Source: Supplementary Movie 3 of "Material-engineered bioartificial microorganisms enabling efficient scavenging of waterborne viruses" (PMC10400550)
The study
The authors feed the single-celled ciliate Paramecium caudatum with Fe3O4 (iron oxide) magnetic nanoparticles carrying an antibody against the virus EV71, so that the particles are taken into the food vacuoles. They call the fed cells E-Para and test how they swim, whether they take up and inactivate viruses in water, and whether they can be collected afterwards.

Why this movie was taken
It belongs to the tests of collecting E-Para with an external magnet. It is a single panel, labelled "E-Para", showing many live cells at low magnification in transmitted light; related still images were taken with a stereomicroscope. There is no fluorescent marker; the nanoparticles themselves are dark. The magnet's position, and when it is present, are not stated. The particle dose for this movie is not stated (the standard feeding was 200 µg/mL for 2 h). No clock or scale bar is seen in the frames checked, and the frame interval is not given.

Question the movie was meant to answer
Does an external magnet affect the movement and distribution of these cells, and if so, how?

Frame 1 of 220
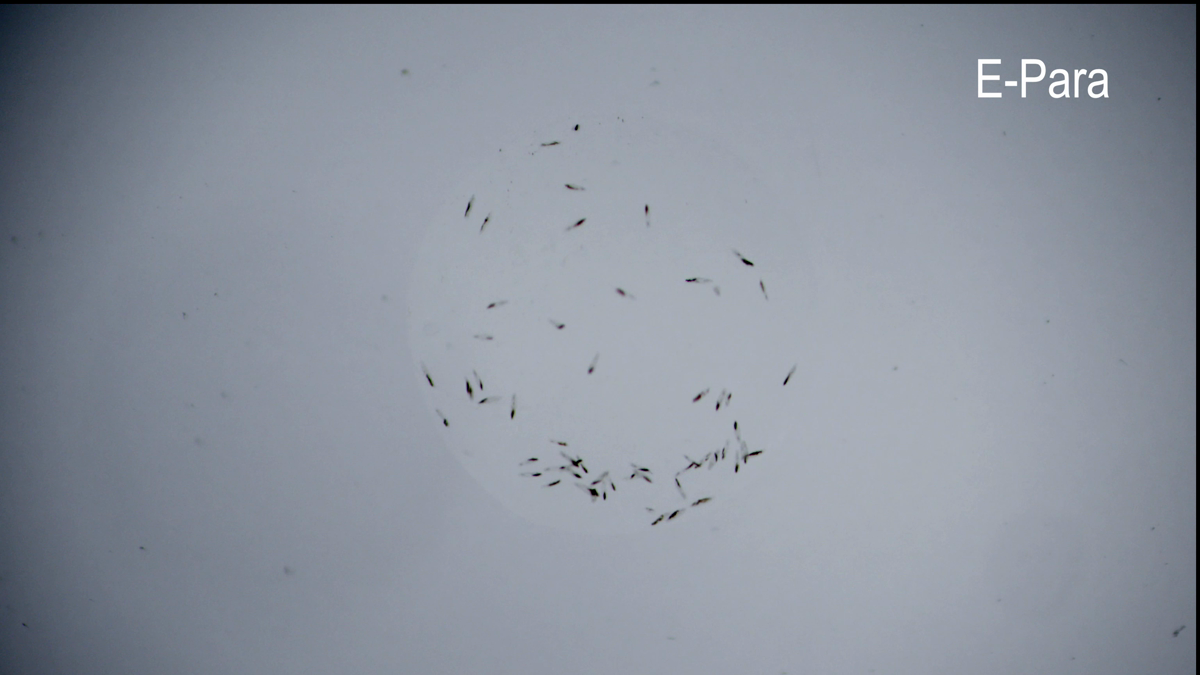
Each dark sliver is a living Paramecium caudatum, driven by thousands of beating cilia that normally carry it along a helical path. Other cilia sweep particles down the oral groove to the cell mouth, where membrane pinches off around them as food vacuoles. These circulate through the cytoplasm while their contents are acidified and digested, and residue leaves through the cytoproct. Iron oxide resists digestion, so fed cells carry a magnetic cargo until they expel it. Many cells here have a dense dark part and a paler end, which fits nanoparticles packed in vacuoles in one region of the cytoplasm. Darkness alone is not proof of iron, because in the study's high-magnification movies unfed cells also tend to be darkest toward one end.

The experiment sets ciliary thrust against magnetic pull: a field gradient tugs on the vacuoles, and the vacuoles must drag the whole cell with them.

Several dozen cells are confined to what is probably a round drop or shallow well. They are already unevenly spread, crowded along one arc of the rim and sparse elsewhere, with their long axes pointing in mixed directions. A magnet may already be acting, but paramecia also gather along boundaries and in mildly acidic, CO2-rich patches, so one frame cannot separate these causes or show who is swimming.

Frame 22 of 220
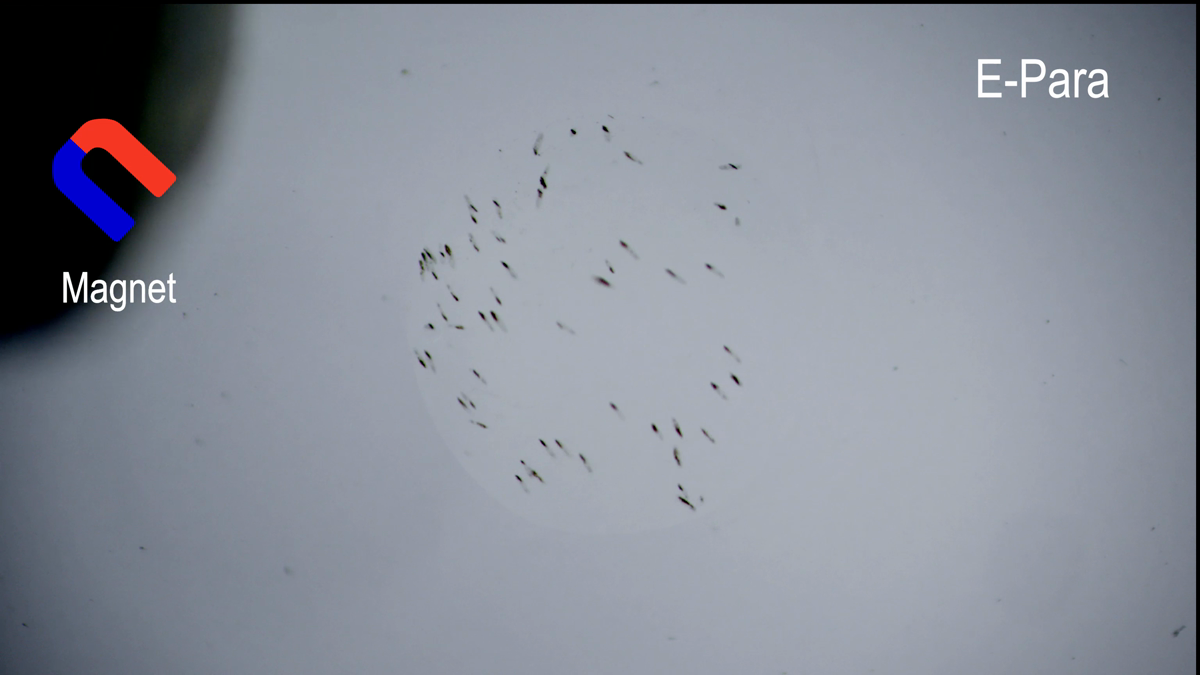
The fed cells turn along a common axis well before they are pulled anywhere. The early crowd loosens while its cells point in mixed directions; at about frames 12–13 most swing onto one diagonal, aimed toward the side where the magnet comes into view at frame 21. Its field probably reached the drop while it was still outside the view. Until about frame 19 there is almost no common drift: cells swim both ways along the diagonal, and about three in four of those moving lead with the pale end, as most did before aligning. The pale end is therefore not just a motion trail. Paramecium normally swims anterior end first, with only brief backward spells (PMC9946239), so the dark cargo probably lies toward the rear.

By the current frame about two thirds of the dark ends face the magnet and the rest face away. Alignment by the field alone would leave cells facing both ways, so this is alignment with some bias. A common drift toward the magnet appears only around frames 20–22, when more cells begin to travel dark end first. The field's torque thus seems to act before its pull can outdo swimming.

Many cells now sit along the rim nearest the magnet, while others remain on the far side. The initial crowd lay on a different arc, so this magnet position does not explain it.

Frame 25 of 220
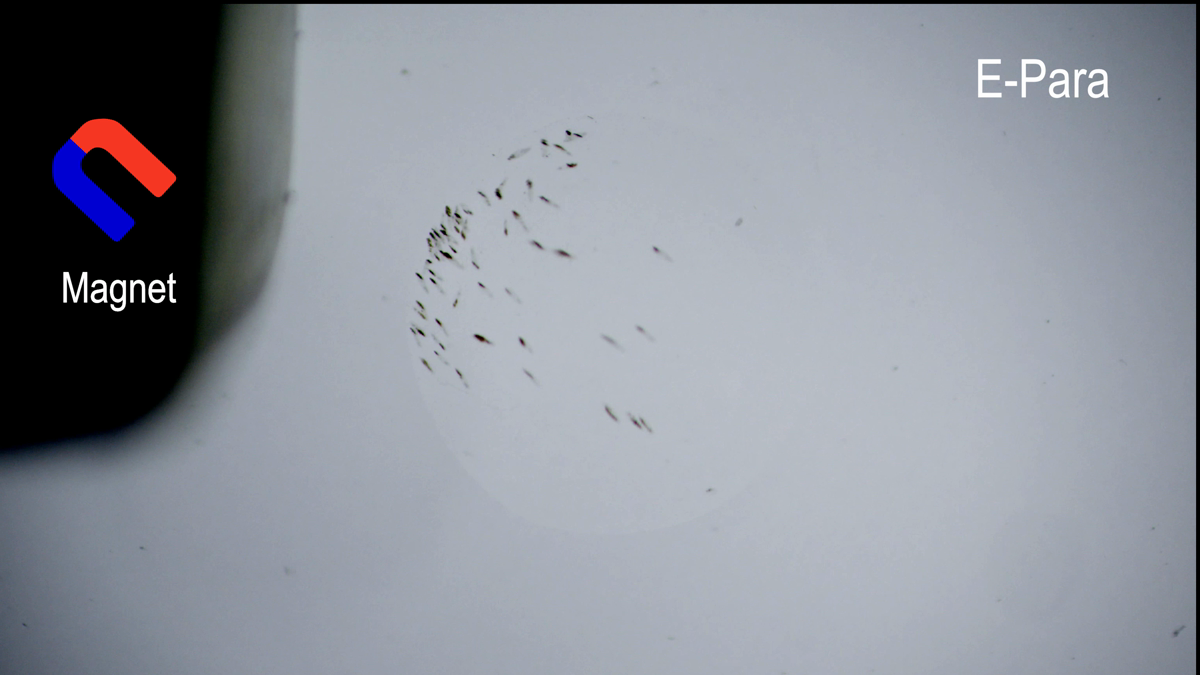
The fed cells are now being collected, and their direction of travel has reversed end for end. As the magnet advances, the far half of the drop empties and most cells pack along the rim facing it. The faint drop edge stays put, so the cells are moving through the water rather than the whole drop shifting. The last stragglers from the far side are crossing the middle, mostly with dark ends leading, whereas before the pull took hold most swam pale end first. Cells near the top have shifted along the rim toward the magnet.

At this scale viscous drag halts a cell almost at once when force stops, so sustained one-way travel needs continuous pull, ciliary thrust, or both. If the dark end is the rear, cells approaching dark end first are probably being towed backwards by their vacuoles, against or despite forward thrust; prolonged ciliary reversal is the alternative. A nearer magnet strengthens the pull. Stragglers probably started farther away, though a lighter iron load could also delay them.

The cells stop at the rim, probably held by the drop's surface, and form a broad arc. Some there lie across the common direction, perhaps still beating and sliding along the boundary. Without unfed cells, magnetic cargo remains an inference, though a strong one.

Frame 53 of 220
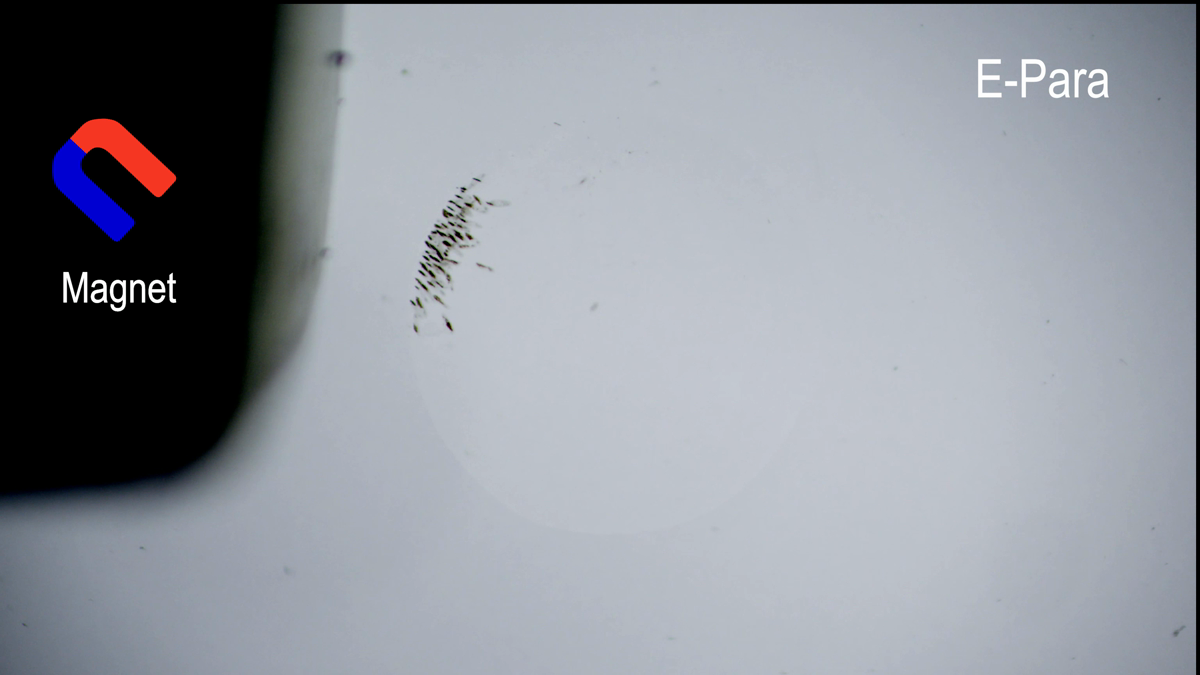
The magnet has now focused the fed cells into one short, dense band at the stretch of rim facing it. Most of the collection is fast and complete by about frame 34; a few stragglers then creep in from both sides. One follows the upper rim and merges with the band, and the last from below is just reaching it, so the boundary stops outward travel but lets cells slide sideways toward the strongest pull. Both are dark, so a light iron load is a poor explanation for their delay, although darkness is only a rough guide to load.

The upper straggler is especially informative. This compact dark body, probably a cell that is not swimming, had stayed at one spot on the upper rim, moving by about a fifth of a cell length or less, until the magnet appeared. It then travels about five cell lengths along the rim, fastest around frames 44–47 as it nears the band. Magnetic pull alone can therefore move a loaded body with little or no ciliary help.

Within the band, many cells lie roughly parallel with small gaps. Magnetized cargoes side by side should repel, which may help space them, but cell bodies and ciliary currents could do the same.

The band persists although the magnet draws back slightly, and a few cells sit loosely on its inner side, perhaps still swimming. Faint bodies in the open drop shift without joining, and could be poorly loaded cells or other particles.

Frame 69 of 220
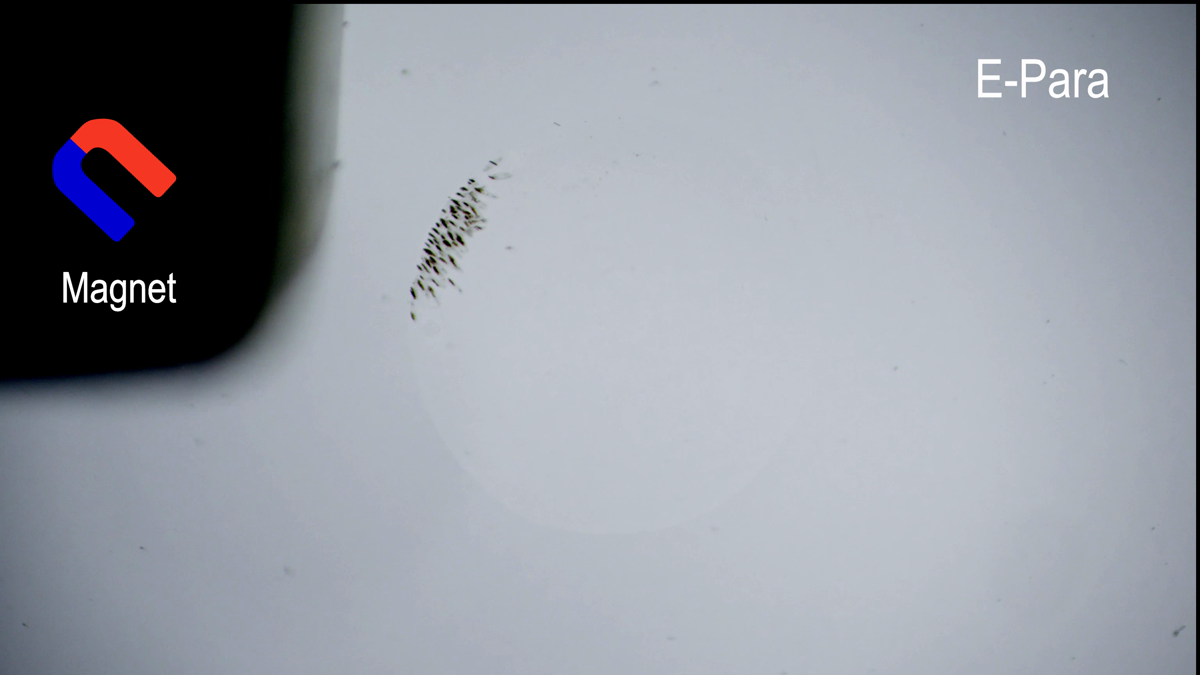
The magnet keeps the fed cells gathered at the rim, and the band now begins to slide along it as the magnet shifts upward in the view. The magnet moves in steps, the largest just before the current frame. Over the interval the band's upper end extends by about a cell length and its lower end draws up similarly. The shift is small, but it fits cells held against the drop's edge and free to slide toward the strongest field. Slow spreading among crowded, still-beating cells could add to it.

The last dark straggler from below has joined. One correction: a faint body in the open drop crosses toward the band early on and is then lost among the cells, so not all such bodies fail to join. A paler cell with fewer iron-filled vacuoles would be pulled more weakly and arrive late, though its load is a guess. Another faint body still lies just inside the band.

No cells visibly leave. That shows stable capture, but not whether their cilia have stopped.

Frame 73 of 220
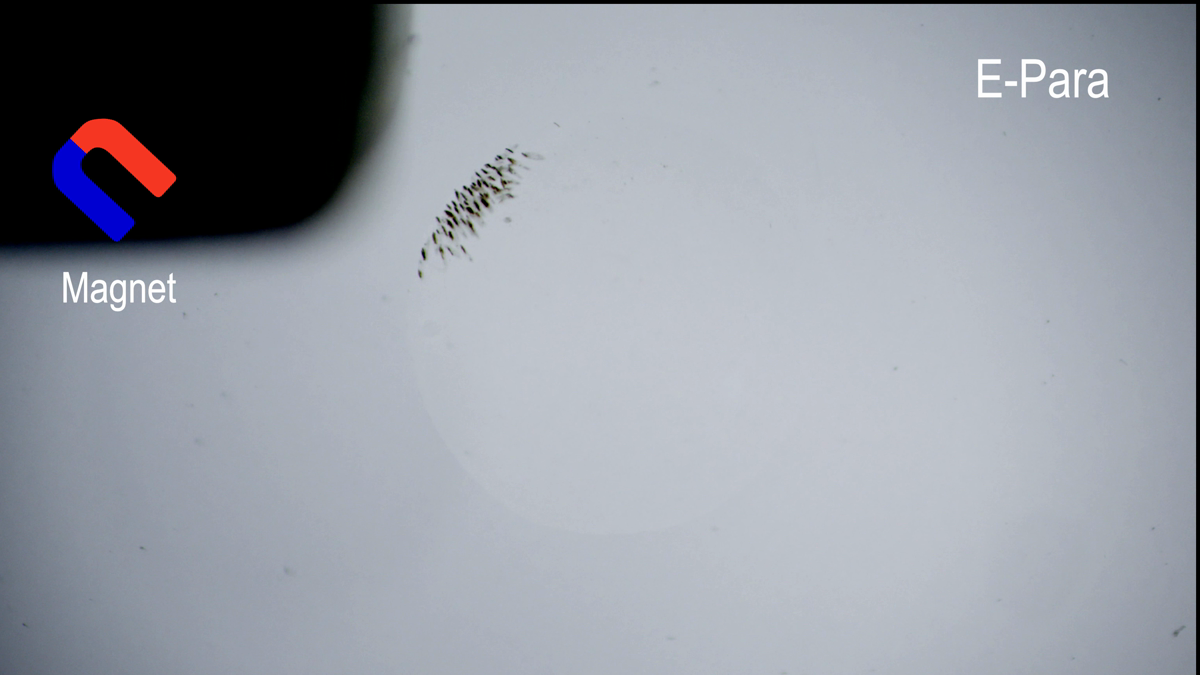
The collected fed cells now travel along the drop's edge as a group, following the moving magnet. The magnet advances steadily up and across the view, and both ends of the band shift the same way in each frame, by just under two cell lengths in total, while the drop's lower edge stays put. This weakens the idea that slow spreading moved the band earlier, because its lower end pulls in as its upper end extends.

The cells move only about a quarter as far as the magnet, as expected if the drop's surface blocks them and only the sideways part of the pull carries them along. Viscous drag should stop them wherever that part vanishes, so their position probably tracks the field with little delay.

The band keeps its order: a paler cell stays at the leading end and a dark one trails. The faint body inside the band also shifts in the same direction, so it may carry some iron, though currents made by its neighbours could drag it. Ciliary activity remains unresolved.

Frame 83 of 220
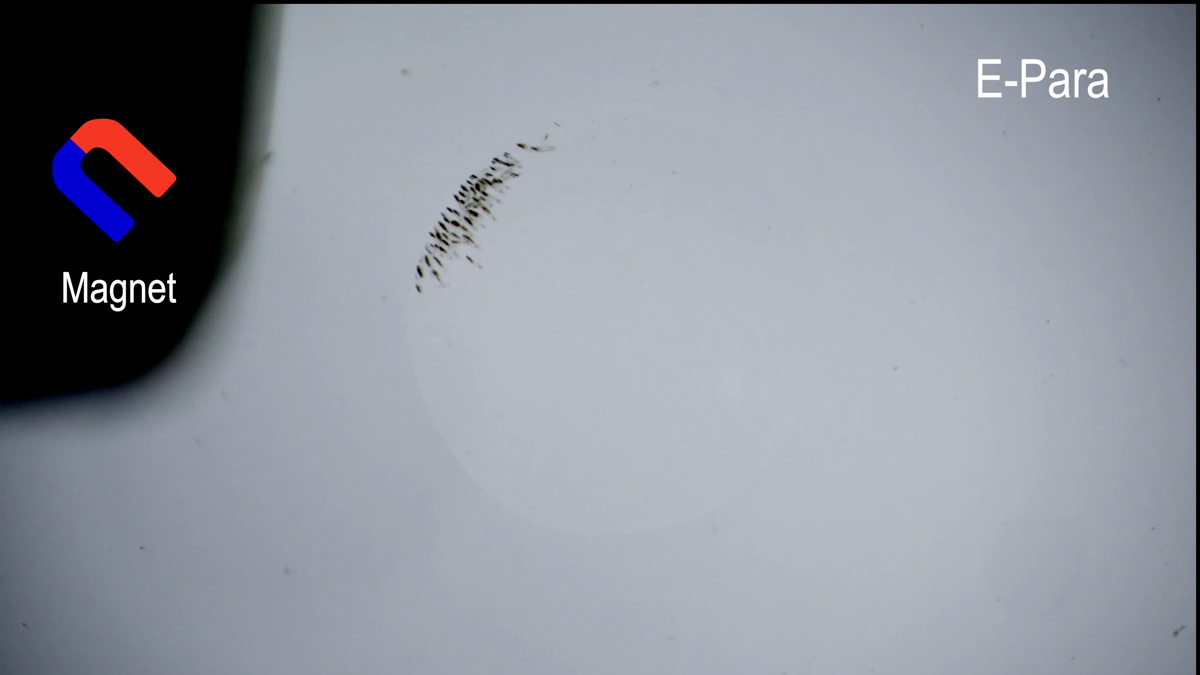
The fed cells reverse direction with the magnet, which shows that its pull sets where they sit along the rim. While the magnet keeps rising, up to about frame 78, the band slides farther along the upper edge. When the magnet then swings down and away, the band moves back, faster toward the end, until its lower end sits slightly beyond where it began. The drop's edge stays put. A one-way current or slow crowding would not reverse like this, so the quick tracking supports a drag-dominated response to the local pull.

The band lengthens as it returns. At the upper end a dark cell and the paler one beside it fall behind, opening a small gap, with the dark cell's pale end apparently trailing. That pale cell led the outward trip, so light iron load alone does not explain its position; its greater distance from the retreating magnet, or its own swimming, could contribute.

The more distant magnet still holds the group, with no visible escape into open water.

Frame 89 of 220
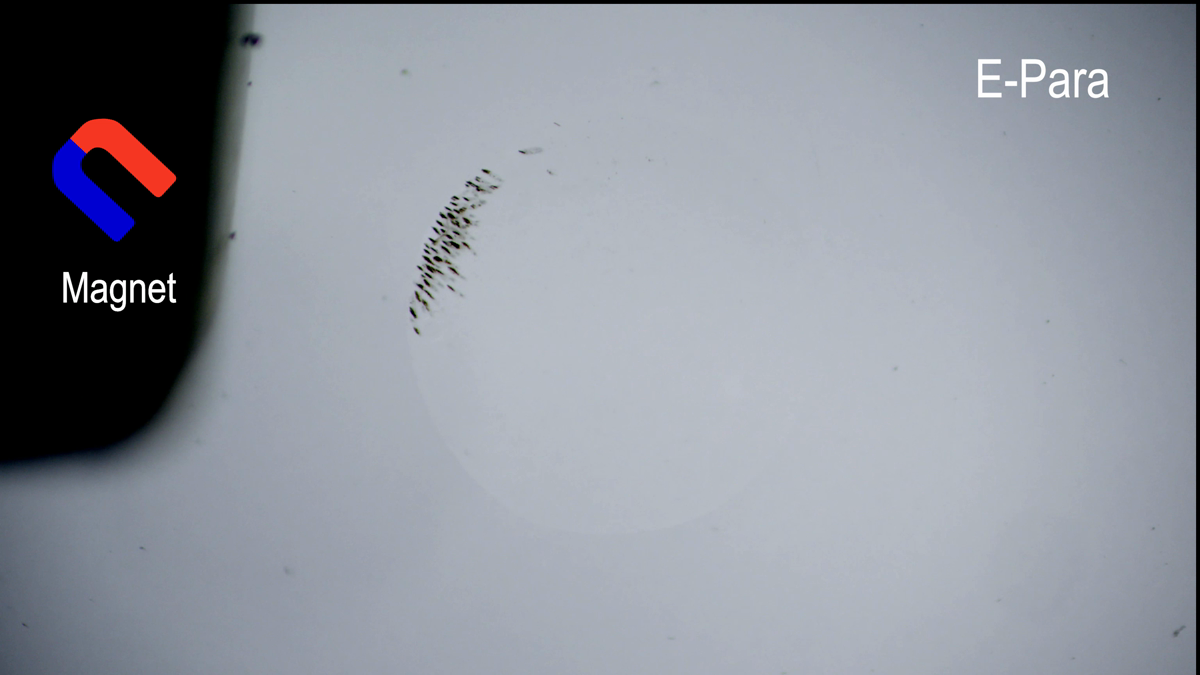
The collected fed cells continue down the rim as the magnet lowers, then stop when it stops. The whole band shifts by just under two cell lengths, nearly all of it by frame 86, and then holds its place with no obvious coasting. This is what viscous drag predicts: the cells settle where the drop's edge balances the pull on their vacuoles, and they move again only when the field does.

The upper end offers a useful comparison. The dark cell that had lagged appears to rejoin the band, while the paler cell beside it creeps only a short way and is left isolated. Both began at nearly the same distance from the magnet, so distance alone no longer explains the pale cell's delay. Fewer iron-filled vacuoles, and so a weaker pull, become more likely, although it could also be adhering to a surface or swimming against the pull.

The large faint body on the band's inner side can no longer be told apart from the packed cells. Another small faint body, just beyond the band's upper end, moves about one and a half cell lengths from the rim into the drop, opposite to the band's pull. It probably carries little iron and is swimming or drifting.

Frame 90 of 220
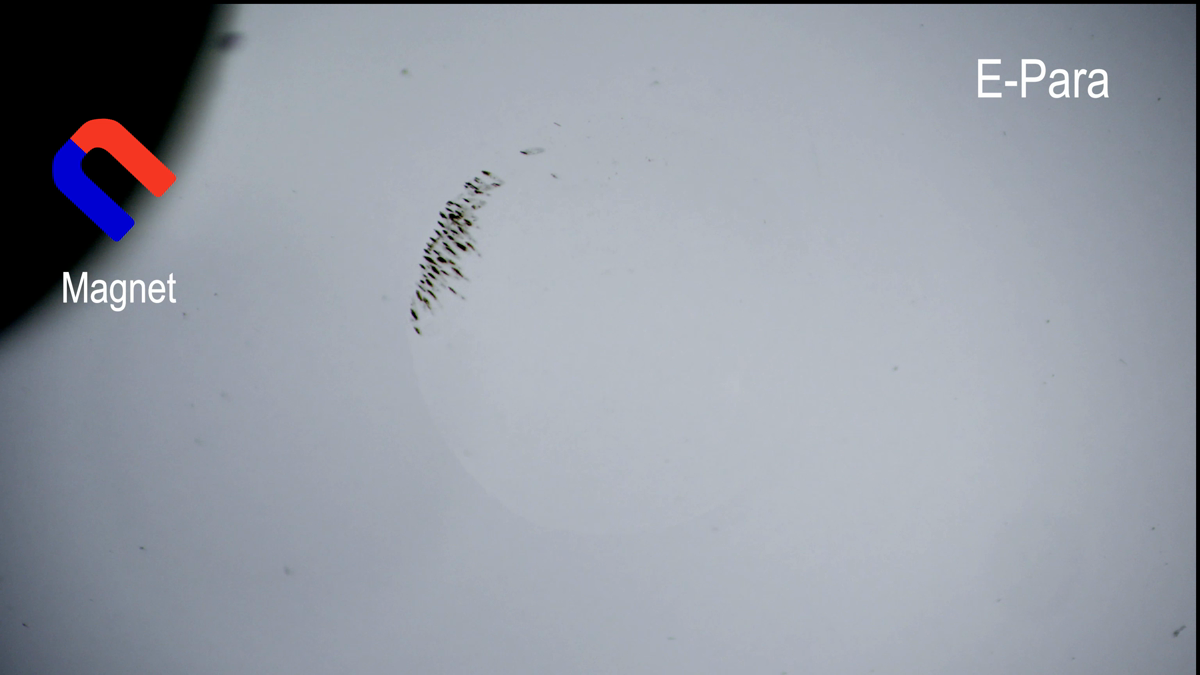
The fed cells stay gathered at the rim although the magnet retreats sharply toward the upper corner within this single frame step. The band keeps its position and order, and its two ends barely shift. A few cells on its inner side may sit slightly farther into the drop, but by too little to call a release.

Pull on the iron-filled vacuoles should fall steeply as the magnet recedes, and its direction should swing toward the upper rim. Holding still does not prove that the remaining pull is strong. Without active swimming or another force, viscous drag would leave even released cells where they were, and one step may be too short for them to slide or swim away. Lasting retention would point to continued magnetic holding, whereas dispersal would show that the cilia can still propel the cells.

The isolated pale cell also stays essentially in place, so adhesion, weak pull and inactivity remain possible explanations.

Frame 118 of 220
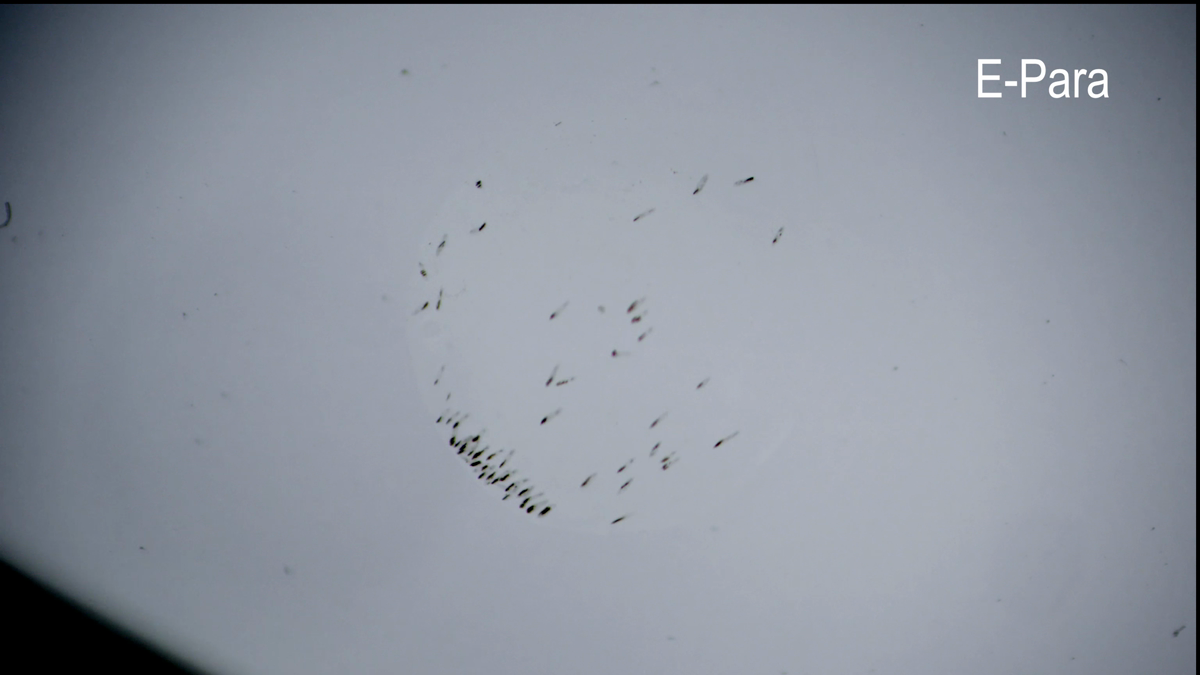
Once the magnet leaves the view, the fed cells break up their band and fan out across the drop, so capture was reversible. Drag alone would have left them at the rim, and one compact dark body at the band's upper end does stay exactly where it was released. Ciliary swimming therefore most likely drives the spread of the rest. The shared axis fades only gradually, so an unseen magnet may still bias their direction. Most cells separate without visible clumping, so their iron loads do not bind them together for long.

About nine in ten of the moving cells now lead with the pale end, the dark end trailing, although they were gathered with dark ends toward the magnet. If they are swimming forward, their cargo sits toward the rear, and their earlier approach to the magnet was probably tail-first towing.

At about frames 107–108 many cells swing onto a new diagonal, and by frame 110 nearly all dark ends point one way along it. For a few frames most still swim pale end first; then cells at the far lower side sweep back along the lower rim, more of them dark end first. The magnet reappears beyond the lower edge by the current frame, with a fresh band facing it. Its field probably arrived first, turning the cells before gathering them. Several cells remain along the old rim and others lie in open water, perhaps delayed by distance, lighter loads or opposing swimming.

